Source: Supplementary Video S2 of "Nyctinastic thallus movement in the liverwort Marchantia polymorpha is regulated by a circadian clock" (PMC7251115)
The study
The authors film gemmalings (young plantlets grown from asexual gemmae) from the side, follow the position of their thallus lobes, and test the roles of the circadian clock and of the plant hormone auxin.

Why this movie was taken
It is the control for videos of gemmalings on medium with added auxin (IAA). One wild-type gemmaling grows on agar medium with mock supplement. Plants were kept in 12 h light/12 h dark for three to five days, moved to the test medium for one more day in that cycle, then filmed in continuous light (blue and red LEDs, 20 °C). Plates stood vertically. Single greyscale view, no fluorescent marker; the plant is dark on a pale background. 192 frames; frame interval and scale are not stated for this video.

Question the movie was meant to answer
How do the size, shape and lobe position of a gemmaling change over time in constant light without added auxin?

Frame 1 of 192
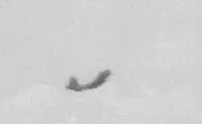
The subject is a young Marchantia gemmaling, a flat haploid plantlet seen edge-on. A gemma carries two opposite apical notches, whose stem cells supply the cells that expand into thallus lobes on either side of an older centre. Light normally sets which face becomes dorsal, and the ventral face anchors the plant with rhizoids. The thallus has no known motor organ, so a lobe probably rises when ventral cells expand faster than dorsal ones and sinks when the balance reverses; turgor changes could add a reversible part. From other work, auxin made largely around the notches acts through a simple TIR1–ARF pathway to shape growth and dorsiventrality. The circadian clock could time either step. Having been entrained to 12 h light/dark, the plant now sits in continuous light, so a persisting daily lobe rhythm would point to the clock rather than to light changes. As the likely mock control, it should rely on its own auxin.

At the start the gemmaling is small and already curved upward: a thin central region joins two raised lobes, one long and ascending obliquely, the other shorter and steeper, perhaps because it is turned toward the viewer. Rhizoids are not resolved. One frame cannot show whether the lobes are rising, falling or at rest.

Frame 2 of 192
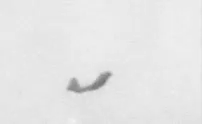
The gemmaling has not measurably grown or moved its lobes over this single frame step. Both lobes keep the same length and slope relative to the thin central region. The whole plant is displaced slightly as one unit, which points to a shift of the plate or camera rather than bending, since differential growth would change the angle between lobe and centre. Its paler look follows the brighter exposure and says nothing about chlorophyll.

This fits a lobe position set by cell expansion, which should build up gradually over many frames, although the unknown frame interval prevents setting a rate limit. It also gives no sign of a fast, turgor-driven jerk at this step. The pose therefore serves as the baseline: later rises or falls should be judged by lobe angle relative to the plant's own centre, and neither a clock nor an auxin effect can be read yet.

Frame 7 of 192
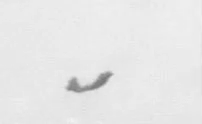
The gemmaling is probably expanding slowly while its lobes hold almost the same pose. The long lobe's tip reaches slightly farther outward without rising, and the outer edge of the short lobe creeps the opposite way, so the plant's span increases by a few percent. Because the two ends move apart, a plate shift cannot explain it, although the gain is close to the blur at the edges and needs later frames to confirm it.

If real, this is what expansion of cells recently produced by the two notches would give: turgor stretches loosened walls, and the lobes lengthen on both sides of the older centre. Dorsal and ventral faces would then be growing at nearly equal rates, since unequal growth would bend the lobe. The long lobe's end may point slightly more outward, a possible first hint of lowering, but its overall slope is essentially unchanged. No rhythm can be read from so short a stretch.

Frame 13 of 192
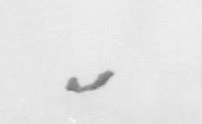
The gemmaling keeps nearly the same pose and, at most, continues its slow expansion. The long lobe's tip ends marginally farther out and no lower relative to the thin centre, while the short lobe looks slightly fuller. These differences barely exceed the flicker between frames, so they support continued growth only weakly. The hint of lowering suggested at frame 7 is not borne out: the tip has not sunk and may sit a trace higher.

With the lobe's slope held, cells on its dorsal and ventral faces are probably elongating at similar rates, adding length with little bending. The fuller short lobe could be lateral expansion behind its notch, or a slight turn toward the viewer, which a single side view cannot separate. A clock-driven rhythm is neither shown nor excluded, because these few frames may cover only a small part of a day.

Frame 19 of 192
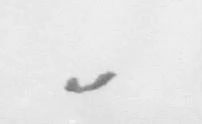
The gemmaling is now clearly expanding, and the outer end of its long lobe is starting to level out. The long lobe's tip moves outward step by step while the short lobe's outer edge creeps the other way, widening the plant's span by about 7%. This steady, two-sided gain supports the slow growth that was only tentative before, as expected if cells derived from both notches are enlarging.

The long lobe's tip gains reach but no height above the thin centre, and the outer part of the lobe flattens by about six degrees. Dorsal cells there are probably expanding a little faster than ventral ones, although lobe margins unfolding or turning could look similar. The middle of the lobe flattens less and the basal strip keeps its slope, so the effect seems confined to younger tissue. A single small, one-way change cannot reveal clock control.

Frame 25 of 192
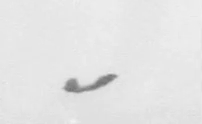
The gemmaling is now lowering its long lobe while it keeps expanding. Across the interval the lobe's tip sinks by nearly a tenth of its height above the plant's centre and still gains a little reach. The outer lobe flattens by about five degrees and its middle by about three, while the thin basal strip keeps its slope. The short lobe's outer base does not rise in exchange, which argues against the plant simply tipping over.

The lowering that began near the tip has therefore spread into the middle of the blade but not measurably to the old centre. Slightly faster dorsal than ventral expansion in this younger tissue would explain the gradual descent, though sagging under added weight or a turgor change could contribute.

The short lobe's top sinks slightly, and its outer base extends into a small point, probably a margin growing or turning outward, so its outline also becomes flatter. Without a later rise, this could be steady flattening or the falling phase of a rhythm.

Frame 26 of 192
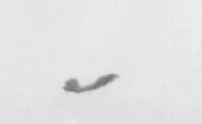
The gemmaling shows no clear further lowering over this single step. The long lobe's tip stays level relative to the thin centre, so the descent has neither continued visibly nor reversed. A faint extension of the tapering tip and a slightly fuller outer shoulder on the short lobe are compatible with continued cell expansion at both ends. One step is too little to separate such growth from a sharper rendering of thin margins.

The angular bend beneath the junction between centre and short lobe is distinct, and the long lobe's basal strip still holds its original slope. The dorsal–ventral growth difference behind the lowering therefore probably lies in the blade's middle and outer part, not beside the old centre. This brief hold cannot be called a turning point of a rhythm.

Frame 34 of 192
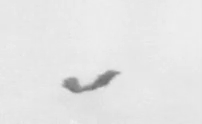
The gemmaling has switched from lowering to raising its lobes, and both sides take part. After little change at first, the long lobe climbs mainly in the later frames, its tip gaining roughly 15% in height above the thin centre. The short lobe's outer base lifts more gradually, so its flat underside becomes oblique. Opposite ends rising together cannot come from the plant tipping over, and sagging under weight cannot explain an ascent.

Ventral cells are therefore probably now expanding faster than dorsal ones on both sides, though a reversible turgor change remains possible. The long lobe's tip still points outward, so the bending probably lies nearer the base. A slightly wider span suggests that growth continues, while the thicker outline of the long lobe could be growth or the blade turning its face toward the viewer.

Frame 26's hold now looks like the low point before this rise. A fall followed by a rise in continuous light fits a clock-driven rhythm, but one reversal without a time scale cannot establish one.

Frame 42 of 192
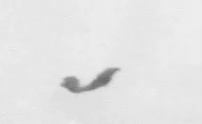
The gemmaling keeps raising its long lobe, but the ascent slows. The lobe's tip gains roughly another 15% in height above the thin centre, mostly in the first half of the interval, and then nearly levels off. Its reach hardly changes, so the lobe becomes steeper. Ventral cells therefore probably led at first, with the two faces moving back toward equal expansion as the rise slowed. A reversible turgor change would give the same outline. The tip no longer droops but still points outward, so bending below it remains the likelier site.

The short lobe turns first: it is steepest at about frames 37–39 and has eased down by some two degrees at the end. Its outer edge pushes out a little and shows a small indentation between two points, perhaps marginal growth flanking a notch, although a turning blade could also expose it. With one lobe just past its high point and the other levelling, the plant has probably reached a peak about 25 frames into the film, counted from the low near frame 26 as a rise of some 12–14 frames. Whether it will recur is open.

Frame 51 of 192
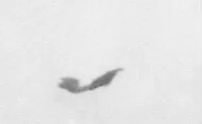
The gemmaling has passed its peak and is lowering both lobes while it expands outward. The short lobe flattens by about five degrees, its outer base and top both sinking, and reaches a low near frame 49–50. The middle of the long lobe flattens by a similar amount, and its upper shoulder smooths into a straighter slope. The long lobe's tip keeps its height above the thin centre only because it also reaches farther out: elongation offsets the decline. The span widens by about 7%.

Both sides sinking together cannot be the plant tipping over. Dorsal expansion has therefore probably moved slightly ahead of ventral in both lobes, although a turning blade or a turgor change could contribute.

The short lobe broadens, and the indentation between its two outer points persists and deepens, which strengthens the case for marginal tissue growing out on either side of a notch.

A fall, a rise and a second fall have now occurred in constant light, with lows near frames 25 and 50. That is suggestive of a rhythm, but two lows give only one estimate of its spacing.

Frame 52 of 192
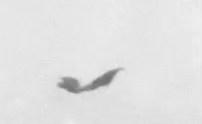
The gemmaling shows no clear lobe movement over this single step. The long lobe's tip and upper edge keep their position relative to the thin centre, so the descent of the preceding frames does not visibly continue. Dorsal and ventral expansion could still differ a little, since such growth would add too little bend in one step to see.

The short lobe's outline is clearer, because this frame is sharper: two outer points flank a distinct indentation, and the upper inner shoulder looks rounder. The persistence of the indentation supports a real gap between two outgrowths, fitting thallus tissue expanding on either side of an apical notch, although folded margins could look alike. Its apparent deepening in this step is not evidence of new growth. This hold fits the low part of a swing but cannot by itself show a turn.

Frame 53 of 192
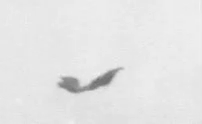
The gemmaling holds its pose over this single step, with no clear growth or lobe movement. The long lobe's tip keeps its reach and its height within the blur, and the outer point of the short lobe stays in place. The descent that ended near frame 50 has not resumed. Any difference in dorsal and ventral expansion is still too small to show as bending in one step, and there is no sign of a rapid turgor-driven movement.

The indentation between the short lobe's two outer points persists, supporting a real gap in the tissue, though an apical notch and a folded margin still cannot be told apart. The long lobe looks slightly fuller near its base, but this is within the blur of its edges and is not evidence of new growth. The step adds nothing for or against clock control.

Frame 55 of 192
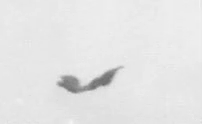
The gemmaling begins to raise its short lobe again. The lobe's top and outer base both lift a little in each step, adding roughly 7% to its height above the thin centre, and its slope is now some two to three degrees steeper than at its low near frame 50. The long lobe does not clearly follow: its tip and upper edge stay within the blur of their earlier height, with no gain in reach.

Ventral cells of the short lobe are probably expanding slightly faster than dorsal ones again, or turgor has shifted slightly, while its tissue goes on enlarging. The change per step is close to the blur, but its steady direction and its start from a low favour a new upward swing. The earlier rise also showed the short lobe turning slightly before the long one.

The long lobe's outline becomes wavier, with a shallow dip along its upper edge, which could mean the blade is buckling or turning, or simply that its margin is rendered differently.

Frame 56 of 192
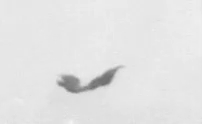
The gemmaling moves little over this single step. The short lobe's top and outer base, and the long lobe's upper edge, sit marginally higher. Each change is within the blur, but all continue the direction in which the short lobe has been moving since its low near frame 50. A small ventral lead in expansion would fit, as would an imbalance too slow to see in one step.

The shallow dip along the long lobe's upper edge persists, so a slight buckle or turn of the blade is more likely than a one-frame artefact.

The short lobe keeps its open indentation between two outer points. A faint trace at the gap's outer edge was absent in the preceding frames and is too close to the blur to count as tissue closing the gap, so the notch reading stands as before. The step adds nothing for or against clock control.

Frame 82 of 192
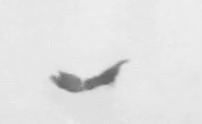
The gemmaling completes another full swing of its lobes while it grows. Both rise at first: the short lobe is steepest near frame 62 and the long lobe a few frames later, its tip about 15% higher with no gain in reach. Both then sink. The short lobe flattens by about ten degrees to a low near frame 75–76 and is climbing again by the end; the long lobe flattens by only about two degrees. Ventral expansion probably led during the climb and dorsal expansion during the fall, on both sides, though turgor could contribute. The long lobe's tip loses no height in the fall because the lobe keeps lengthening. As the lobes lie lower, both ends move apart, and the span ends nearly a fifth wider.

The bases of both lobes also fill in over the thin centre, leaving a narrow cleft, so tissue is probably expanding near the older centre too, although turning blades could hide it. The long lobe's dip smooths out, and the short lobe's outer indentation stays open, so a notch remains plausible. A faint tuft appears beneath the outer long lobe in the last few frames, perhaps the first rhizoids.

Lows near frames 25, 50 and 75 are evenly spaced, which makes a self-sustained rhythm more likely than occasional bending.

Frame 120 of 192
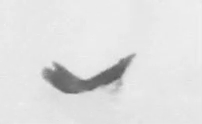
The gemmaling swings its lobes up, down and up again as it grows. Both lobes rise until about frame 90, then sink to a low near frame 101: the short lobe flattens by about six degrees, and the long lobe's end bends toward horizontal and loses about 7% of its height above the centre. From about frame 103 both climb, the long lobe straightening, and the short lobe is steepest near frame 115–117 before it starts to ease down. The long lobe's tip ends over 20% higher than at the start and the span over a fifth wider. Growth has therefore continued throughout, while ventral and dorsal expansion probably took turns in the lead on both sides; a turgor contribution remains possible.

The cleft over the old centre closes by about frame 90, as tissue expands or the overlying blades turn. Beneath the outer long lobe, the faint tuft lengthens downward, probably rhizoids growing from the ventral epidermis, though fine threads are not resolved. The short lobe's notch-like gap persists.

High points near frames 37, 62, 89 and about 115 lie some 25 frames apart in constant light. This regular spacing strongly favours a self-sustained rhythm; the film carries no clock, so its length in hours is not shown.

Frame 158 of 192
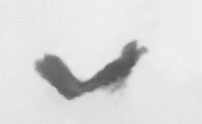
The gemmaling is now growing tissue at both ends and shaping it as well as lengthening it. A small shoulder behind the long lobe's tip, already present at frame 120, grows into a rounded outgrowth that overtakes the original tip at about frame 137. This lobe now has two projections flanking a gap, which supports an apical notch between expanding lobes, although an unfolding margin could look similar.

The original tip first dips slightly, gains most of its height between about frames 130 and 140, then changes little while its end turns down. Much of the later increase in lobe height is therefore outgrowth rather than bending. The short lobe swings more clearly: it is lowest near frame 125, steepens by about seven degrees to frame 139, eases by one or two degrees to about 149, then climbs again. Its gap becomes shallower, perhaps by tissue filling in or turning, while its underside sharpens into a corner near the old centre. Ventral expansion probably leads during each climb, with turgor possible.

The span is about a fifth wider, and the probable rhizoids form a broader fringe. The falls are now small and sit on a net upward bend, but their timing continues the spacing of about 25 frames.

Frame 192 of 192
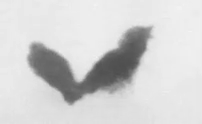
The gemmaling first spreads, then raises both lobes together. The short lobe is steepest near frame 160–165, then sinks by about three degrees to a low near frame 174, while the long lobe merely stops steepening. Both ends move outward meanwhile, suggesting overall expansion with dorsal growth level with ventral in one lobe and ahead of it in the other. From about frame 180 reach stops increasing and both lobes steepen, narrowing the V over the old centre. Ventral expansion probably leads again on both sides, although turgor could contribute. By the end, both lobes stand roughly 35–45% higher above the cleft.

The long lobe's rounded outgrowth broadens and reaches past the original tip, which is left as a small point. The gaps at both lobe ends shrink, so tissue is filling in or the blades are turning, and the notches are harder to identify.

The short lobe has now peaked near frames 37, 62, 89, 115, 139 and 162, with lows between them and a further rise at the end: a recurrence about every 25 frames. This favours a self-sustained rhythm superimposed on growth. In a companion film of this study, taken hourly, the lobes also swing about every 26 frames, so this film is probably hourly too and the rhythm circadian, though its own interval is not stated.

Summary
A Marchantia gemmaling grows from two opposite apical notches, which supply cells that expand into lobes. Lobe position probably follows the balance of dorsal and ventral expansion, with turgor possibly contributing. In other work, added auxin makes dorsal epidermal cells expand and the thallus curve down, and blocking the auxin response gives V-shaped thalli [PMC4447296]; auxin levels in wild-type gemmalings cycle in constant light [PMC9202859]. Neither auxin nor the clock is visible here.

The plant lengthened throughout while its lobes rose and fell. The short lobe shows it best: it was lowest near frames 25, 49, 75, 100, 125, 149 and 175, steepest near 37, 62, 89, 115, 139 and 162, and rising again at the end. The long lobe swung less and usually turned a few frames later. Early falls reached eight to ten degrees; later ones were one to three, on a net upward bend. Meanwhile, tissue filled in over the old centre (by about 90), probable rhizoids lengthened beneath the long lobe (from about 82), and a rounded outgrowth overtook its original tip (about 137). By frame 192, two broad lobes formed a V.

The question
The movie largely answers this for one plant. Between frames 1 and 192, the span grew about 2.7-fold and the height about 3.7-fold. The thin, curved plantlet became a broad V, and its lobes ended steeper than they began.

Lobe position cycled about every 25 frames in constant light, so the rhythm is self-sustained. The interval is not stated, but a companion film taken hourly shows swings about every 26 frames, so this film is probably hourly and lasts eight days. That fits a 25.5 h free-running rhythm of delayed fluorescence in this species [PMC9546472], and the growth of the outline, about 0.30 per day if hourly, is close to a published thallus rate of 0.31 [PMC5226888]. "Circadian" is therefore likely but inferred.

The study's other three films match Videos S1, S3 and S4, so this is almost certainly the mock control. The 10 nM IAA plant keeps a rhythm of about 25 frames but its lobes flatten over time; the 100 nM plant stays flat, with no consistent rhythm. One plant per treatment cannot establish what auxin does.

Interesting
First, the short lobe lengthened about fivefold with little interruption, even while its angle swung. The alternation of spreading and raising may therefore be largely one tilt rhythm, since a lowered lobe reaches farther out, rather than two growth rhythms out of phase. I am fairly sure of this for the short lobe; the long lobe's thin tip makes its length less certain. Tracking surface marks on both faces, in wild type and clock mutants, would test it; brief osmotic treatment would reveal any reversible turgor part.

Second, the fringe of probable rhizoids is obvious beneath the long lobe but not the short one (120–192). Rhizoid growth may differ between the two halves through local moisture, contact or auxin. I am fairly sure of the visible asymmetry, less sure of the identity. Close-up imaging from both sides, with plants rotated, would help.

Third, the outgrowth behind the long lobe's tip (120–158) could be tissue beside a notch, or a central lobe, which forms between two notches after each bifurcates, first at about 6.6 days [PMC5226888]. It could also be an unfolding margin. My confidence is low. Simultaneous top-view imaging with an apical-notch reporter would distinguish these.

